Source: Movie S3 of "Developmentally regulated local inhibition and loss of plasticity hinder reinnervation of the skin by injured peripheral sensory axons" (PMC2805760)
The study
The authors cut the peripheral branches of trigeminal sensory neurons with a femtosecond laser in live zebrafish embryos and larvae, film the axons afterwards, and ask how their behaviour depends on developmental stage and on signalling in the neuron. These axons end in branched arbors between the two epithelial layers of the head skin.

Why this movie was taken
It belongs to a set comparing axotomy at 30, 54 and 78 hours post-fertilization (hpf). From the file order this is most likely the 54 hpf example, but 78 hpf is possible. No treatment is indicated for this set. Trigeminal neurons express GFP (shown in white) from a sensory reporter transgene. It is a single panel of confocal projections. The yellow arrow in the first frame most likely marks the axotomy site. Imaging lasted about 12 h according to the paper; there are 48 frames, with no printed clock, stated frame interval or scale bar.

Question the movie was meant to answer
What happens to the axon on either side of the cut, and where does any new growth go relative to the skin area the arbor occupied before?

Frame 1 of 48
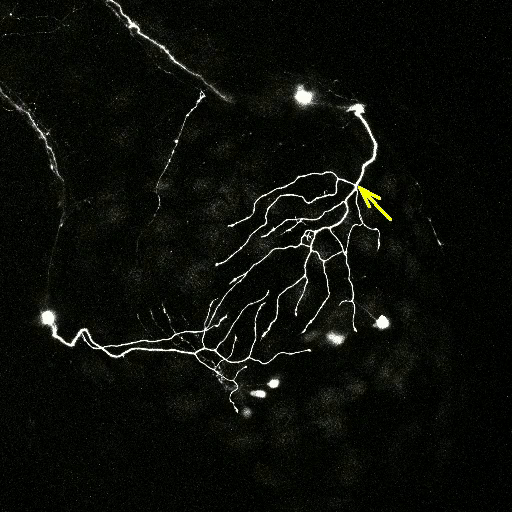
The sensory endings of the head skin appear intact here: GFP fills at least two trigeminal axon arbors, and the branches still run unbroken past the presumed cut site at the arrow. The frame therefore probably precedes axotomy, or shows the axon before any visible separation. Each arbor belongs to a neuron whose cell body sits in the trigeminal ganglion; the peripheral axon enters the epidermis and spreads as bare endings between its two epithelial layers, where it detects touch, chemical and thermal stimuli. The large rounded body at the base of each arbor is probably that cell body, because a dimmer process leaves its other side, as a central axon would. Here a thick parent axon reaches a main fork at the arrow and divides into long, thin branches with mostly free tips. A second arbor approaches from the opposite side, and its branches come close to those of the first with only limited overlap. In earlier work on zebrafish, such spacing arose because growing arbors repel one another and themselves; a still frame cannot show that repulsion.

A cut at this fork would isolate most or all of the arbor from its cell body, so the distal branches should depend on their own survival machinery while the proximal stump may regrow. The test is whether new branches re-enter the vacated skin, avoid it, or leave it to the uncut neighbour. A faint separate neurite runs along the outer margin of the head, beyond the arbor. The smaller rounded bodies cannot be identified with confidence.

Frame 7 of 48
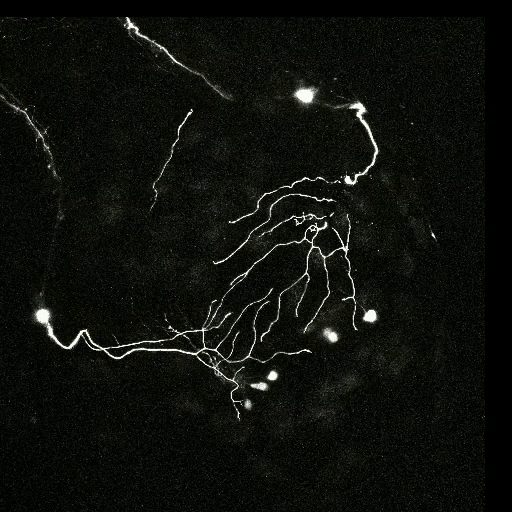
The parent axon has now been severed at the marked fork. The opening frames hold a single unchanged picture of the intact arbor, so this is the first view after the cut, and the time since the cut is unknown. The proximal stump ends in a swollen, GFP-rich bulb, probably where the membrane has resealed and transported material is piling up; it has no clear regrowth yet. Beyond it, the fork and the nearest branch segments have vanished, along with a short hooked side branch, leaving several disconnected pieces. Direct laser damage or early local breakdown could explain this loss; rapid dieback from both cut ends is less likely, since severed zebrafish trigeminal axons are reported not to show it (PMC3780720). The uppermost branch still comes close to the bulb, with small fragments between them, so a residual thread cannot be excluded.

Most of the detached arbor remains continuous and keeps its GFP, so its membranes are probably still intact. In other axons, such a lag precedes Wallerian degeneration, while survival factors such as NMNAT2 run down and eventually release SARM1. The uncut neighbour largely keeps its territory, with no clear invasion of skin still occupied by the severed branches.

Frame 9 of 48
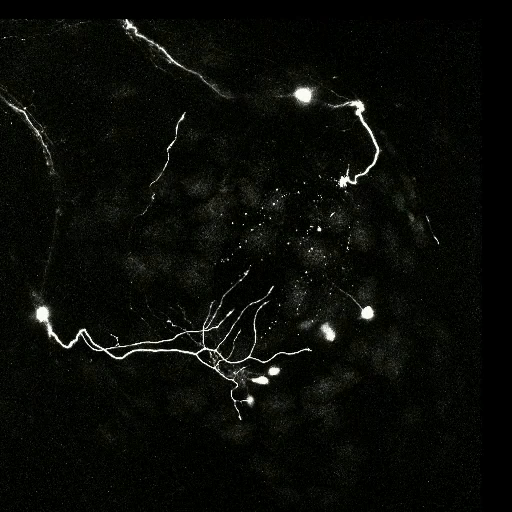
The detached arbor has gone through the explosive fragmentation phase of Wallerian degeneration. By frame 8 most severed branches had broken into rows of GFP-filled beads along their former paths, yet one long upper piece and a short lateral piece stayed continuous; by frame 9 these too had collapsed. If about 12 h of imaging covers only the frames after the held opening picture, each step is about 18 min, so whole branches broke up within roughly one step; the full lag since the cut cannot be read. Breakup along whole branches suggests self-destruction rather than slow dieback, probably through SARM1-driven NAD⁺ loss and calpain cleavage of the cytoskeleton. The staggered timing suggests that each isolated piece kept its own clock. The uppermost branch beaded right up to the stump, so a surviving connection is now unlikely.

The debris is already sparser. In larval zebrafish skin, keratinocytes engulf nearly all such fragments (PMC10110399); no engulfing cell is identifiable here.

The proximal stump survives and has sprouted short, spiky, filopodium-like protrusions, but no regenerating branch. The neighbour's endings stay intact without clearly advancing into the newly vacated skin.

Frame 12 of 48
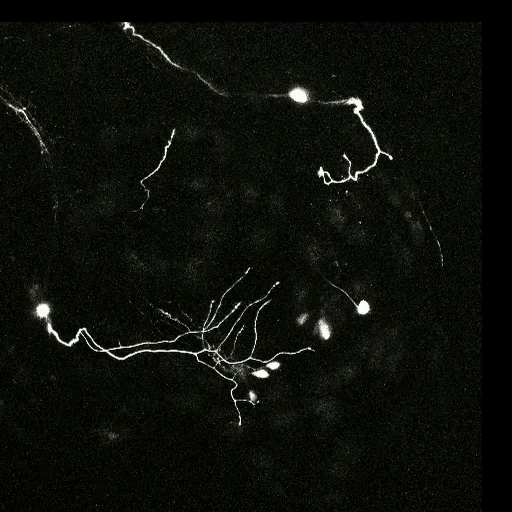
The cut axon has switched from sealing its stump to regrowing, while the skin has nearly finished clearing the dead arbor. Most beads disappear by frame 10 and only a few specks remain now. The uncut endings keep their GFP, so bleaching is unlikely; probably neighbouring skin cells engulf the fragments, although acid quenching of GFP inside phagosomes could make them look gone before they are digested.

The stump's blunt end lengthened, split into two tips by frame 11, and has now pushed out a short, hooked branch. A spike just behind the old end has become a side branch, and another has sprouted from the outer bend of the intact shaft. Regrowth therefore uses both the cut end and new collaterals, probably through local actin and microtubule remodelling.

So far the branches run along the edge of the vacated skin or turn away from it, despite little visible debris. That could reflect avoidance, but they are too short to judge. The neighbour's tips have scarcely advanced.

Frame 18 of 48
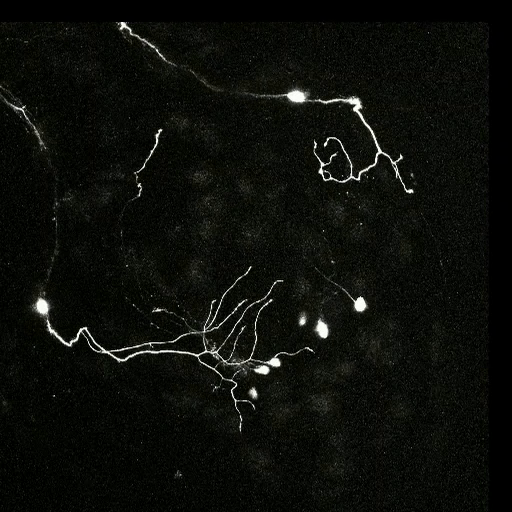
The cut neuron is regrowing vigorously, but its new endings mostly fail to extend into the skin it lost. The inner collateral first lengthens back toward the parent axon, then arches over by frame 16 and turns its tip toward the branches at the old cut end. Those branches also head back, so several tips now curl inside one small patch. The outer collateral gains most of its length between frames 15 and 16, runs outward from the injured end and then nearly pauses, while a short twig forms near its base. It stops close to a faint neurite that was already there before the cut and did not fragment with the severed arbor. That neurite has itself lengthened along the outer margin, or come better into view, by about frame 15, so the collateral may be joining an existing path.

The axon clearly can build new branches, so directional guidance seems the limiting step. Avoidance now looks more plausible: visible debris is almost gone, and the neighbour's central tips have barely advanced, making direct contact repulsion by them unlikely. The skin or residual axon material may be inhibitory, but random turning or tip-to-tip repulsion could also produce these curls.

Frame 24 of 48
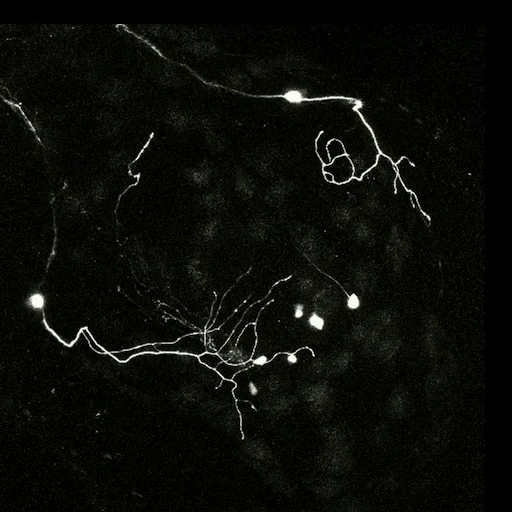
The regenerating axon now divides its effort unequally: its outer branch keeps exploring, while the inner branches stay trapped in a tight coil. The outer collateral resumes growth after its pause, forks at its tip around frame 20, then extends outward and adds side twigs, which fits a growth cone that probes, splits and stabilizes one leading branch. It heads along the faint neurite that predates the cut, which makes guidance by an existing process plausible though unproven.

At the old cut end, tips lengthen only slightly and curve inward until they meet or cross sister branches, forming apparently closed loops. These contacts persist so far without obvious retraction, so strong self-repulsion now seems a weaker explanation for the curls; fusion cannot be inferred from a projection. A short spike pokes from the coil toward the vacated skin at frame 21 and is gone by frame 22, so the stump does test that side. Growth capacity is clearly intact, so a local barrier or loss of guidance remains plausible.

The uncut neighbour's longest tip facing the gap advances steadily, entering only the edge of the old territory, and leaves the central vacated skin largely empty. Neither arbor is rapidly reclaiming it, even though most visible debris disappeared many frames ago.

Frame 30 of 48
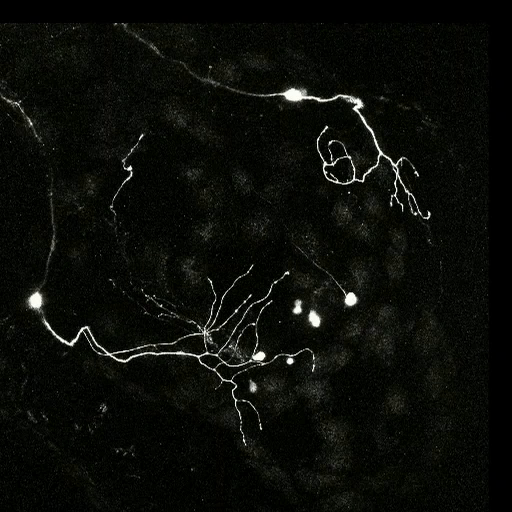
The injured axon has shifted from extending outward to branching locally, and it still does not reclaim its old skin. The outer branch's leading tip barely advances and ends in a small hook, while side twigs behind it lengthen and one forks, making a compact tuft. Growth machinery is therefore still active, but probably spread among competing tips instead of driving one leader. Beyond the hook, a hair-thin process runs out near the leader's sister tip and by frame 28 meets the line of the older faint neurite; by frame 30 it carries a small swelling. It may be a fine protrusion of the injured axon feeling along that path, or part of the older neurite itself.

The large loops at the cut end persist, but one arm of the smallest loop thins and breaks at about frames 29–30, so sister contacts can be pruned.

The uncut neighbour can also grow: a lower side twig lengthens clearly and steadily from frame 24, and its outermost tip bends further around, both away from the vacated area. One short upper twig lengthens toward that area, but the longest tips facing it are nearly stationary. Both arbors thus grow elsewhere while the gap stays largely empty, consistent with poorly permissive skin, although missing attractive cues would look the same.

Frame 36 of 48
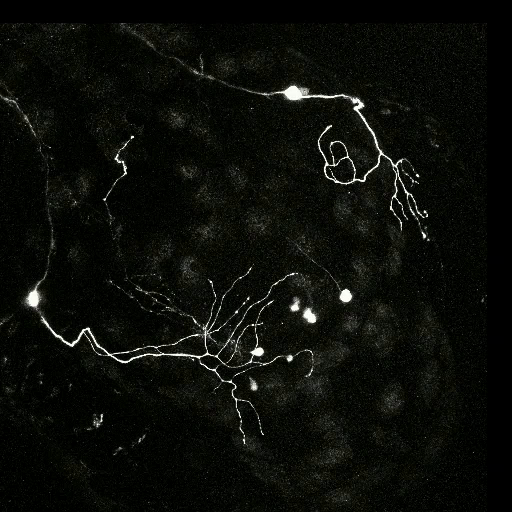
The injured axon resumes outward growth but keeps to the route it has already chosen, outside most of the skin it lost. From about frame 33, the sister tip of the outer fork, rather than the hooked former leader, thickens and advances along the hair-thin process lying ahead of it, and becomes a continuous branch by frame 36 while the hook stays behind. Leadership has thus passed from a stalled tip to its sibling, which fits growth cones competing within one axon. Two inner twigs of the tuft also lengthen, so extension and local branching now run in parallel. The new tip heads toward the faint neurite that predates the cut, so that neurite may act as a guide.

The coil is pruned rather than enlarged: the broken arm of its smallest loop breaks up and shortens, and a tip that had overshot a sister branch withdraws to the crossing by about frame 34. The larger loops stay, so their tips look stably stalled rather than slowly on their way out.

The neighbour's longest tip facing the gap resumes slow growth, but bends along its edge; another tip curls further back, and a short twig crosses a sister branch. Such selective turning favours local guidance over exhausted growth capacity, though it does not identify an inhibitory cue.

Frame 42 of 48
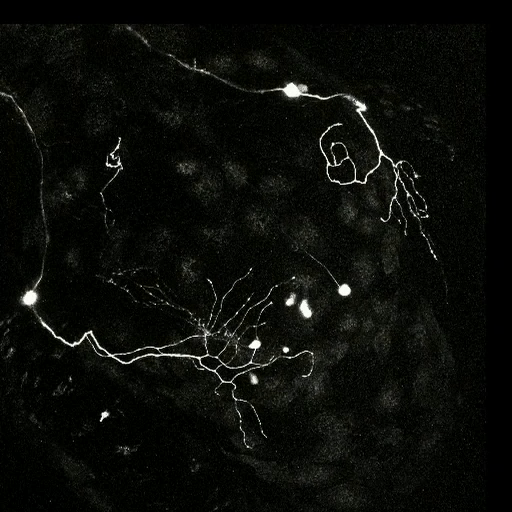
The injured axon keeps lengthening its outer branch, and its leader now follows the line of the faint neurite. That tip gains most of its length by about frame 40, then slows, with the neurite still visible ahead. Because this neurite was present before the cut and outlived the severed arbor, it is an uncut process rather than new regrowth, and following it is the likeliest reading, though projections cannot prove contact. Behind the leader, an outer side twig lengthens toward the old hook, while another twig hooks toward the vacated skin around frames 39–40, so the gap's margin is not absolutely closed. At the old cut end, the last stub of the broken loop arm is absorbed by about frame 42, and the coil's free tip only curls further inward.

The neighbour's longest tip facing the gap stalls or slips back slightly, so its late growth has not become an invasion.

A separate, apparently uncut neurite also folds into small loops, so curling need not come from injury or vacated skin. That weakens it as evidence for a local inhibitor.

The rounded bodies shift together relative to the neighbour's branches, one leaving a branch it had overlapped, so they are probably separate cells at another depth.

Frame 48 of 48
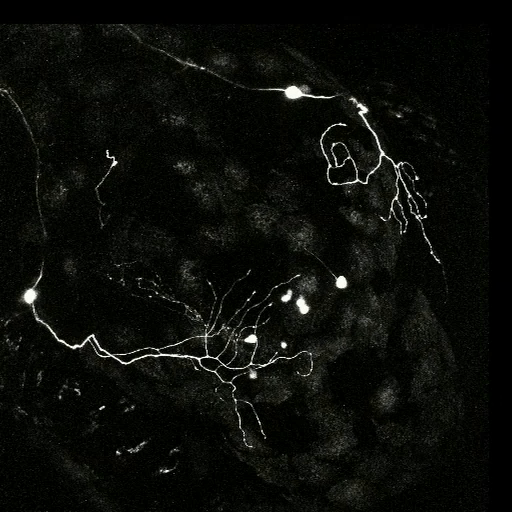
The injured axon ends the movie settled beside its old territory: it has rebuilt an arbor but left most of its former skin empty. Its outer leader adds only a short length and does not clearly reach the end of the faint neurite. The coil keeps its larger loops while its free tip inches inward. The inner twig that hooked toward the gap makes no further headway. The break in its shaft near the cell body at the last frame is probably depth loss from the projection, because that stretch was already dim before the cut and the arbor beyond stays bright and unbeaded.

The neighbour's longest tip resumes slow growth into the gap's edge, while its outermost tip curls into a nearly closed loop. The separate neurite opens most of its small loops after about frame 45, so such folds can be reversible.

Regrowth capacity therefore outlasts re-entry, consistent with a persistent local barrier or missing attractive cues; one untreated arbor cannot separate them. The pattern matches published work: trigeminal axons cut after about 36 hpf avoid their former territory, and inhibiting Rho kinase improves re-entry (PMC3101194), which favours an inhibitory signal.

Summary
Trigeminal neurons spread bare sensory endings between the two skin layers, and each ending depends on supply from its cell body. Frames 1–6 hold one picture of the intact arbor, so the recording after the cut begins at frame 7. Times count from frame 7 and assume that about 12 h covers frames 7–48 (about 18 min each); the delay between cutting and frame 7 is unknown. At frame 7 the axon is severed but most of the detached arbor is still continuous. It fragments by frames 8–9 (within about 0.6 h), as in Wallerian degeneration, and its debris is almost gone by frame 12 (about 1.5 h), probably taken up by skin cells. The proximal stump survives, sprouts by frame 9, and by frame 12 grows from both its cut end and new collaterals. By frame 24 (about 5 h) the inner branches coil near the cut while an outer collateral extends along the territory's margin, on the line of a faint uncut neurite that was there before the cut. That collateral branches into a tuft around frame 30; its leading tip hooks and stalls, and a sister tip takes over from about frame 33. At frame 48 most of the former territory remains empty; the uncut neighbour has entered only its edge.

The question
The movie answers clearly for this one axon, but only partly as a general rule. The distal part dies and is cleared (frames 7–12). The proximal part survives and regrows vigorously (frames 12–48). New growth largely fails to re-enter the former territory: the inner branches coil near the old cut site, and the outer ones run alongside the gap, with one twig hooking toward it and then stalling (frames 24, 36, 48). Growth capacity is therefore not what limits reinnervation. This agrees with published work, in which trigeminal axons cut after about 36 hpf avoid their former territory and intact neighbours do not sprout into it (PMC3101194). In a companion film of the same set, with no printed stage, regrowing branches do run straight back through the skin they lost, so avoidance is not inevitable. This movie alone cannot separate an inhibitory cue from missing attraction or random turning, has only a single picture from before the cut, and cannot show an effect of age.

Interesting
1. Isolated pieces of one arbor fragment at different times: two remain continuous at frame 8 and collapse by frame 9. Each piece may run its own degeneration clock, perhaps set by its NMNAT2 supply. Moderately sure; faster imaging with axonal calcium or NAD⁺ sensors, and SARM1 loss, would test it.

2. The uncut neighbour grows elsewhere but scarcely occupies the vacated skin. Its longest tip facing the gap advances by only about a fifth of the gap's depth, most of it before frame 24, while other tips lengthen away. Either that skin resists uninjured axons too, or the neighbour is already near its mature size. Sure of the observation, unsure of the cause; removing the injured neuron's cell body, or cutting at several ages while measuring uncut neighbours, would help.

3. Regenerating branches treat contacts with their sisters differently: large loops last for hours, but one arm of the smallest loop breaks around frames 29–30 and is absorbed by about frame 42, and an overshooting tip withdraws by frame 34. An uncut neighbour tip and a separate neurite also curl. Self-repulsion may be weak or delayed, with redundant branches pruned later. Tentative, since projections can mimic contact; high-resolution three-dimensional imaging, with uncut controls, would test it.

4. The outer regrowth follows the line of an older, uncut neurite. Existing processes may offer a permissive track where vacated skin does not. Tentative; removing that neurite before the cut would test it.

